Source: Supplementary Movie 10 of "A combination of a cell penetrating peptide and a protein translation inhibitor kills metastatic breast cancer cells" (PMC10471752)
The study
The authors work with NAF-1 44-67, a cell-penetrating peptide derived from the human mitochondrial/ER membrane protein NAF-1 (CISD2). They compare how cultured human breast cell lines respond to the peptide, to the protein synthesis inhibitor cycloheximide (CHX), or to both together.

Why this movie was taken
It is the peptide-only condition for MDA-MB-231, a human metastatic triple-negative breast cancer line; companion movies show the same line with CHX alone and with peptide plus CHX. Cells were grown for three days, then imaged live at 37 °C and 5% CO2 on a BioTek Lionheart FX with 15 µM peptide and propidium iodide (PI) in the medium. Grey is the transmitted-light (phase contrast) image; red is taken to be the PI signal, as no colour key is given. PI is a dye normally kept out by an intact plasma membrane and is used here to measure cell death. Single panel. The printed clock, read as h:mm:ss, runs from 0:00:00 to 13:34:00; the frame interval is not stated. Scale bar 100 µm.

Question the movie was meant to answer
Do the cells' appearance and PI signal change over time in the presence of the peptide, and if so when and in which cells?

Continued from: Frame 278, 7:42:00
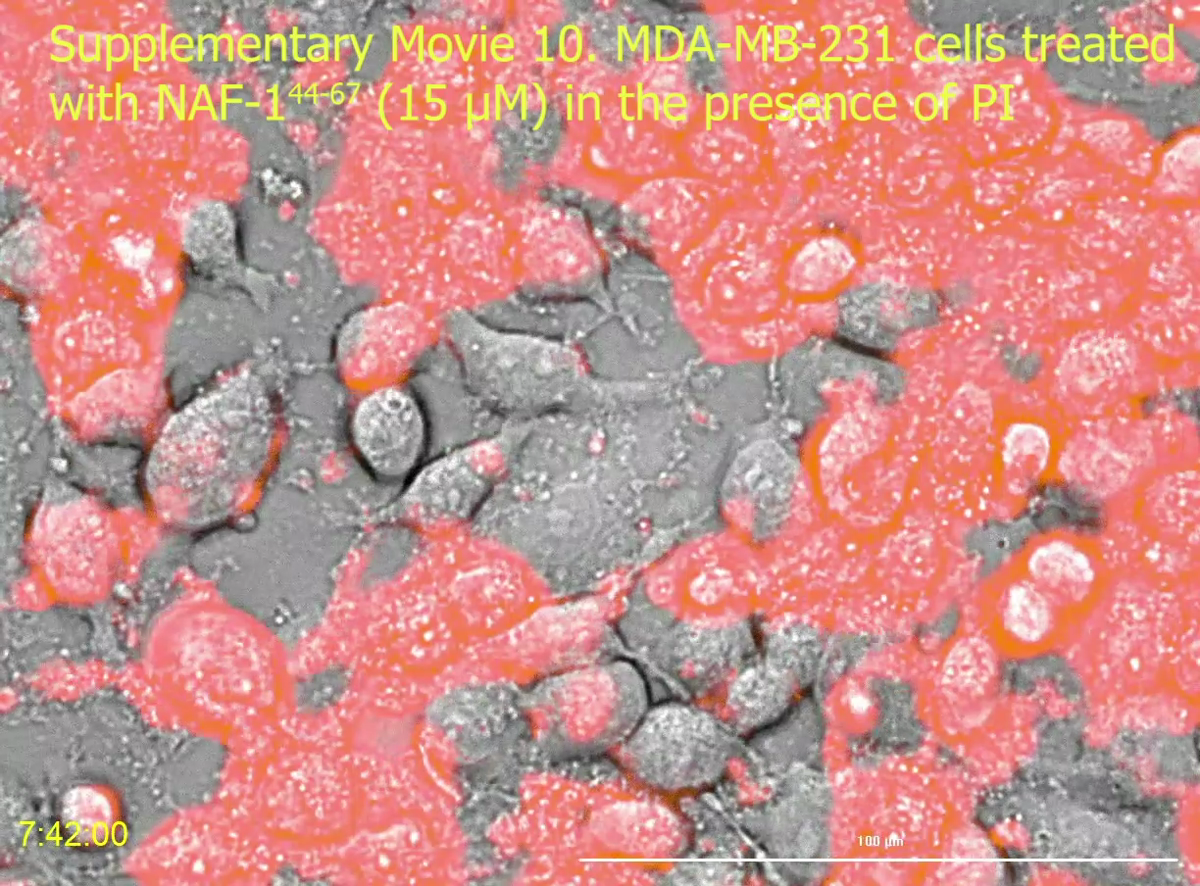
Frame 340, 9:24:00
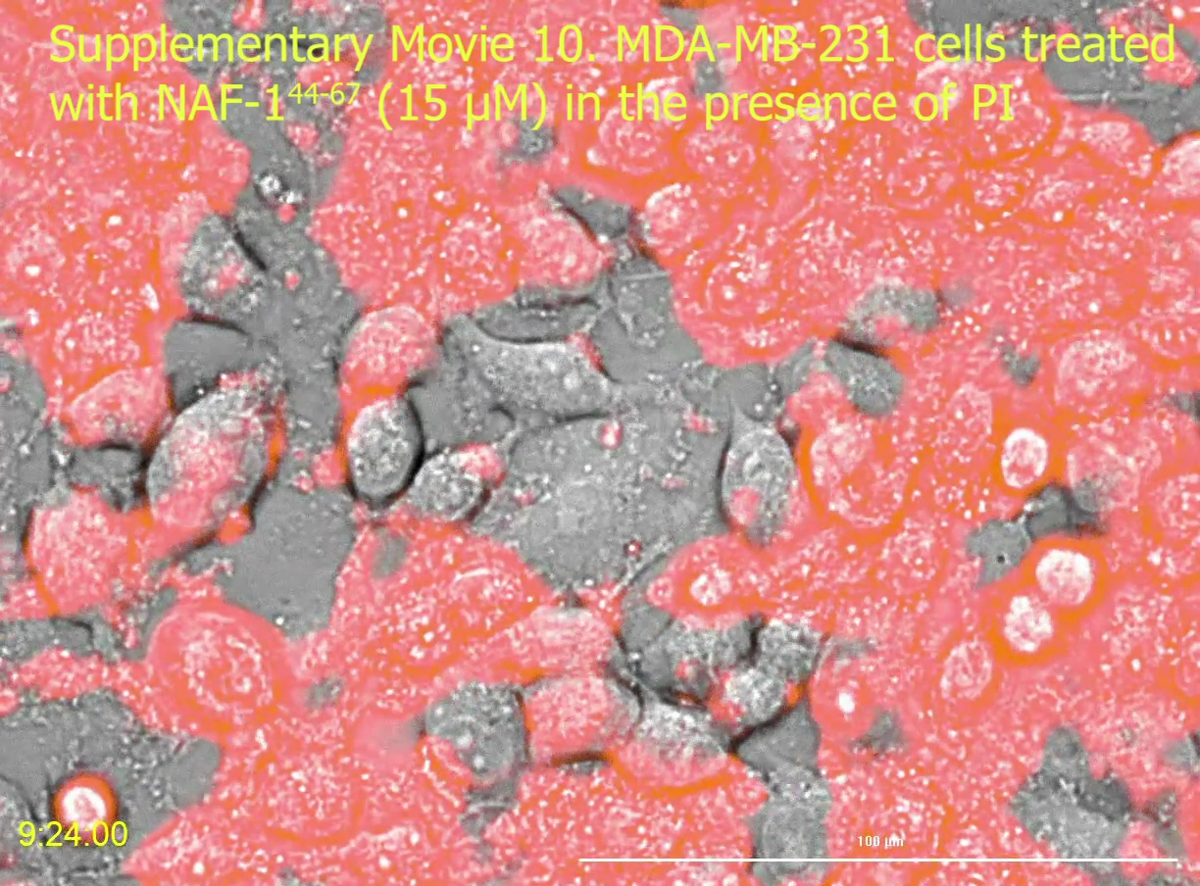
Few intact survivors are newly breached in this interval, while cells already permeable go on to collapse. A PI-positive but still rounded, refractile cell in the upper-right patch keeps its dome until 8:32 and has lost it by 8:50, which supports the two-step sequence of dye entry first and loss of dense contents later. Two neighbouring bodies that stay compact and bright are the daughters of the division seen at the start. PI has marked at least one of them since about 3:40, so the second step can lag by more than five hours or may not occur.

The left-edge cell marked at the burst is evenly filled by 7:58, and a lower-centre cell with patchy PI fills by about 8:16. Its contracted neighbour flattens and shows PI along its lower side by 8:50, where a spreading dead cell may overlap it.

The body that had shrunk and blistered beside the upper-left patch instead broadens into a granular cell with only a small PI patch, so its shrinkage was not terminal. The oval cell right of the central flat cell also keeps a confined PI spot, more consistent with attached debris than a breached membrane. The central flat cell remains spread and intact, perhaps because it took up less peptide or resists it better.

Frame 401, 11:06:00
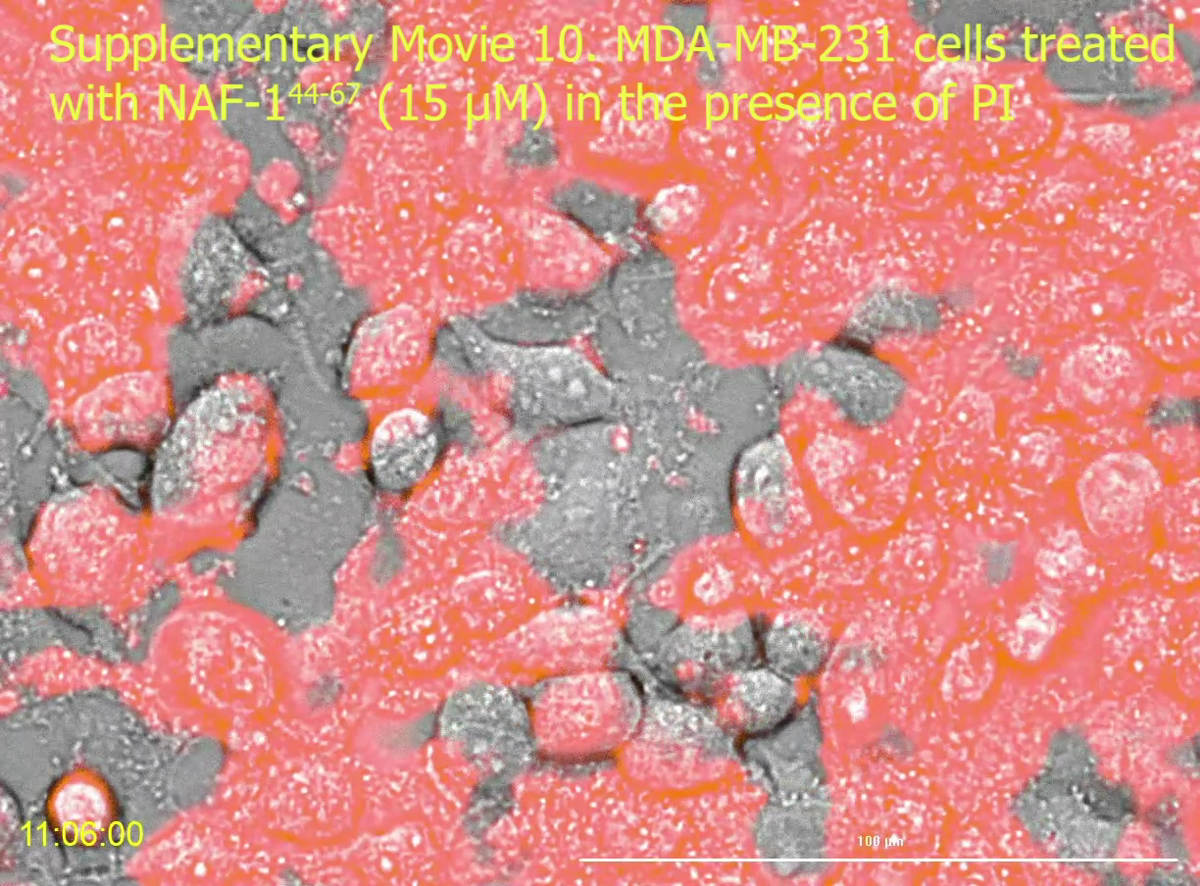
Delayed rupture now reaches some of the holdouts. The smaller contracted cell bordering the central flat cell keeps its compact shape for more than an hour with only local PI. Signal becomes patchy across it by 10:50, and within minutes of 11:06 PI fills a broad sheet lapping over the flat cell's margin, so gradual leakage ended in fast swelling. Its round neighbour still mostly excludes the dye. The flat cell also lacks clear filling, but its opposite side appears drawn in, perhaps a late start to contraction.

In the right-hand dead patch, the surviving partner of the right-hand pair, a PI-marked dome since about 3:40, loses its bright rim within minutes around 10:00, a delay of about six hours. The two daughter cells whose collapse I thought might not occur are visibly flatter and duller by 11:06. Loss of dense contents is therefore delayed, not avoided, in these cells.

The granular cell beside the upper-left patch, which earlier shrank and blistered, still carries only a small PI patch at its edge, now lengthened. It does not fill, so nothing here shows secondary necrosis after apoptosis; the patch could be attached debris or a local leak.

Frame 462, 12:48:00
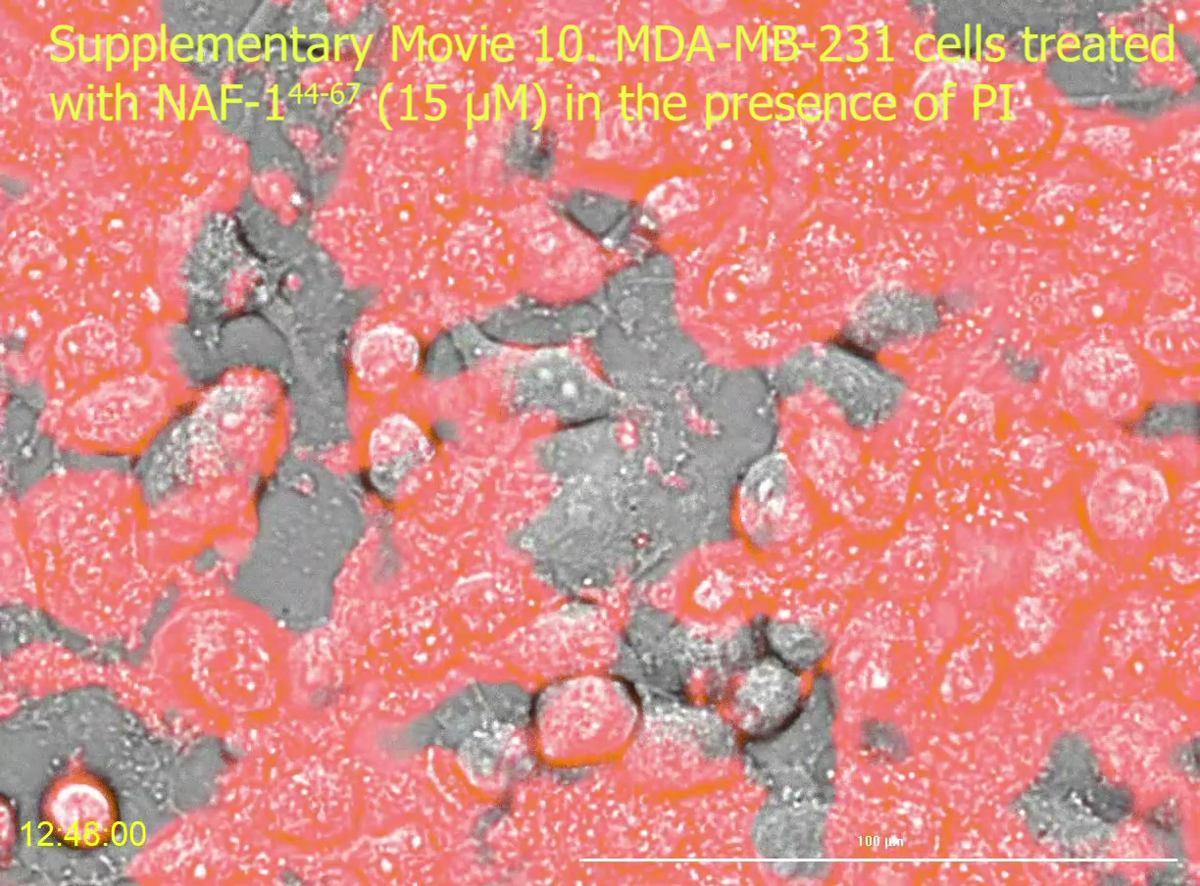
Few new cells are breached in this interval; most of the change is in cells already permeable or leaking. On the left, the PI-positive domed cell below the large oval cell is still compact at 11:40 but has flattened into a broad sheet by 11:56, another delayed, fast loss of dense contents. In the right-hand patch, more bright bodies have dulled.

Not every permeable cell spreads. The PI-positive oval cell above the round holdout becomes a smaller, bright sphere between 12:14 and 12:32, probably passive recoil as its remaining attachments release, since active contraction is unlikely after a breach.

The round holdout itself gains PI over its upper part from 11:24, yet part stays unstained at 12:48, so slow leakage or overlap are both possible. Below the centre, a round, PI-excluding cell shrinks and becomes granular, with PI at its lower edge.

The central flat cell neither fills nor rounds up, which weakens my suggestion that it had begun contracting. Several compact cells below it also remain largely PI-negative, though that does not prove they are viable.

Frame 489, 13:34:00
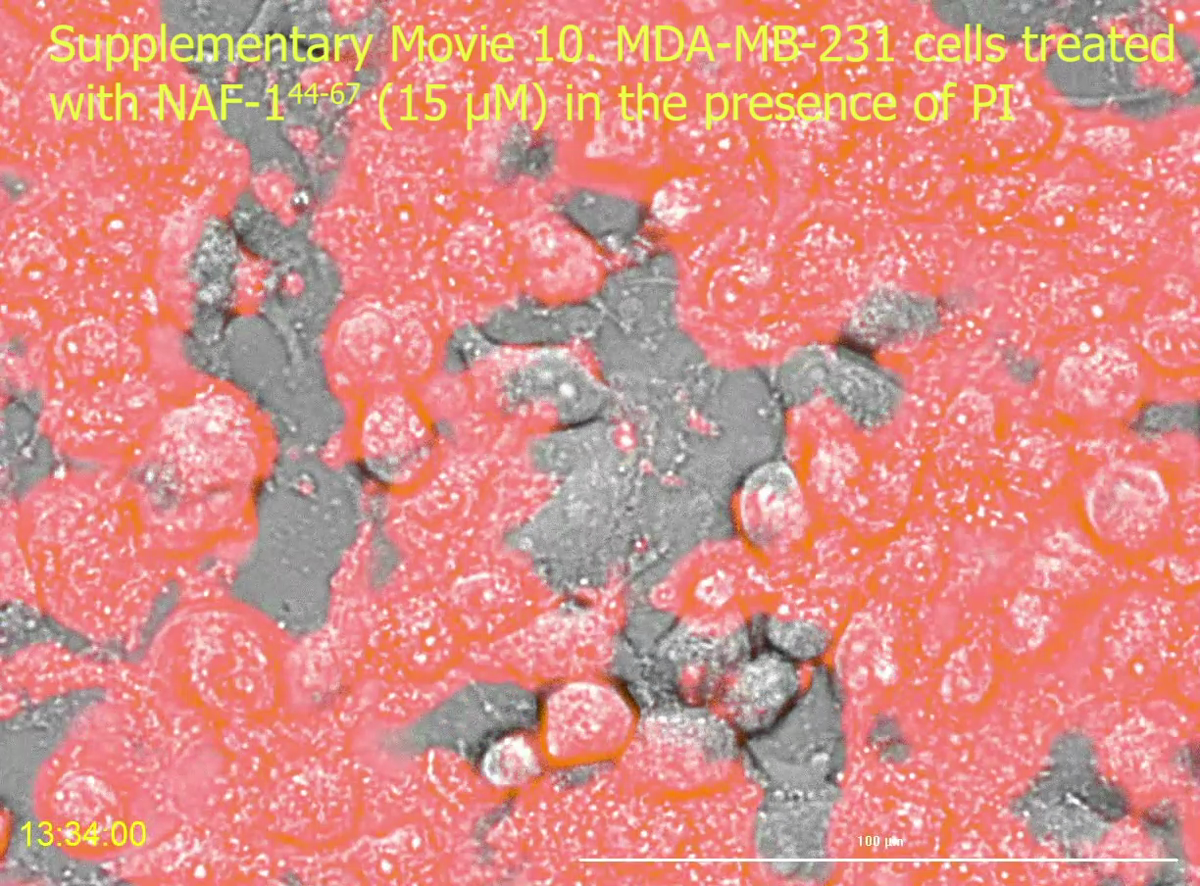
Late breakdown continues among damaged cells, but a few still exclude PI when the movie ends. The isolated PI-positive dome near the lower-left corner stays compact and refractile to 13:10, starts to widen by 13:18 and is a broad, dull sheet by 13:26, again fitting abrupt loss of dense contents long after dye entry. The recoiled sphere above the round holdout also broadens and loses its bright rim, so its compact state was a delay, not an alternative to spreading as I implied.

The large oval cell on the left, marked with PI since the nearby burst at 7:42, now fills almost entirely and rounds up, leaving a small unstained corner. PI extends further down the round holdout, favouring slow leakage over overlap. Low in the field, a granular cell instead condenses into a small refractile body with some PI.

The central flat cell and several compact cells below it still lack clear filling. In companion movies of this line, untreated and CHX-only cells remain almost free of PI for about 20 hours, whereas peptide plus CHX also gives mass PI entry. The peptide is therefore the likely killer, though these are single fields.

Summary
MDA-MB-231 cells normally stay spread by balancing adhesion against actomyosin tension, and an intact plasma membrane keeps PI out. At 0:00:00 most cells are spread and PI-negative, and by 0:08 one has completed furrowing. By about 0:18 many draw in their edges and become compact bodies on thin tethers. The first clear whole-cell PI filling comes at 1:32–1:50. Permeable cells are mostly clustered by 3:10, with one isolated focus, and appear in several separate places by 4:26. PI covers about 41% of the field by 5:20, barely rises until 7:00, climbs to about 55% by 8:00, then rises slowly to 71%.

Individual cells contract, wait minutes to hours, then admit PI. Many broaden and flatten, which fits lytic death. Some first persist as refractile PI-positive domes and collapse later. A few condense; one shrinks and blisters, then broadens again without filling. At 13:34 a flat central cell and several compact cells still lack clear filling. The peptide probably drives this sequence, but the molecular death pathway is not visible.

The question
Yes: both appearance and PI signal change. Retraction is evident by about 0:18, PI fills a first cell by 1:50, and most cells are affected by 7:40. The frames at 0:00:00, 3:10, 7:40 and 13:34 show this course. Spread and contracted cells alike are intact at first; the contracted ones then fill asynchronously, while a small minority still exclude PI at the end.

The movie clearly answers whether, when and where change occurs. Companion movies support the peptide as the cause: untreated and CHX-only cells of this line stay almost free of PI for about 20 hours, while peptide plus CHX also gives mass PI entry. These are single fields, overlapping dead cells obscure some borders, and PI reports permeability rather than the earlier commitment to die.

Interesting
1. PI entry can precede loss of dense contents by minutes to hours. The lower-left dome is PI-positive by 7:10 and flattens only by 13:26; the right-hand pair's survivor waits from about 3:40 to 10:00; and the daughters of the early division stay compact for hours before dulling. Small leaks may form before gross rupture; in ferroptosis, uptake of small dyes precedes lysis and NINJ1 contributes to both [PMC10987646]. I am confident of the sequence, not the mechanism. Size-graded dextrans, LDH release and NINJ1 loss could test it.

2. Early permeable cells cluster (3:10), although separate foci arise. This could mean a spreading signal, such as lipid peroxidation in ferroptosis, or merely uneven density or exposure. Ferroptotic trigger waves travel at about 5.5 µm per minute in other cells [PMC11639682], which would cross this 200 µm field in under 40 minutes; here PI entry takes many hours and leaves gaps, so a simple wave is unlikely. The burst at 7:42 shows another trap: PI appears around one lysed cell within about 50 µm, probably as spilled nucleic acid or overlap. Tests include spatial statistics corrected for density, a lipid-peroxidation reporter, ferrostatin-1 and iron chelation.

3. Survival is uneven: the central flat cell neither rounds nor clearly fills, despite dead neighbours. It may take up less peptide, repair better or be in a different state. I am moderately confident that it resists longer, but not that it is viable. Labelled peptide, a viability dye and regrowth after washout would test this.

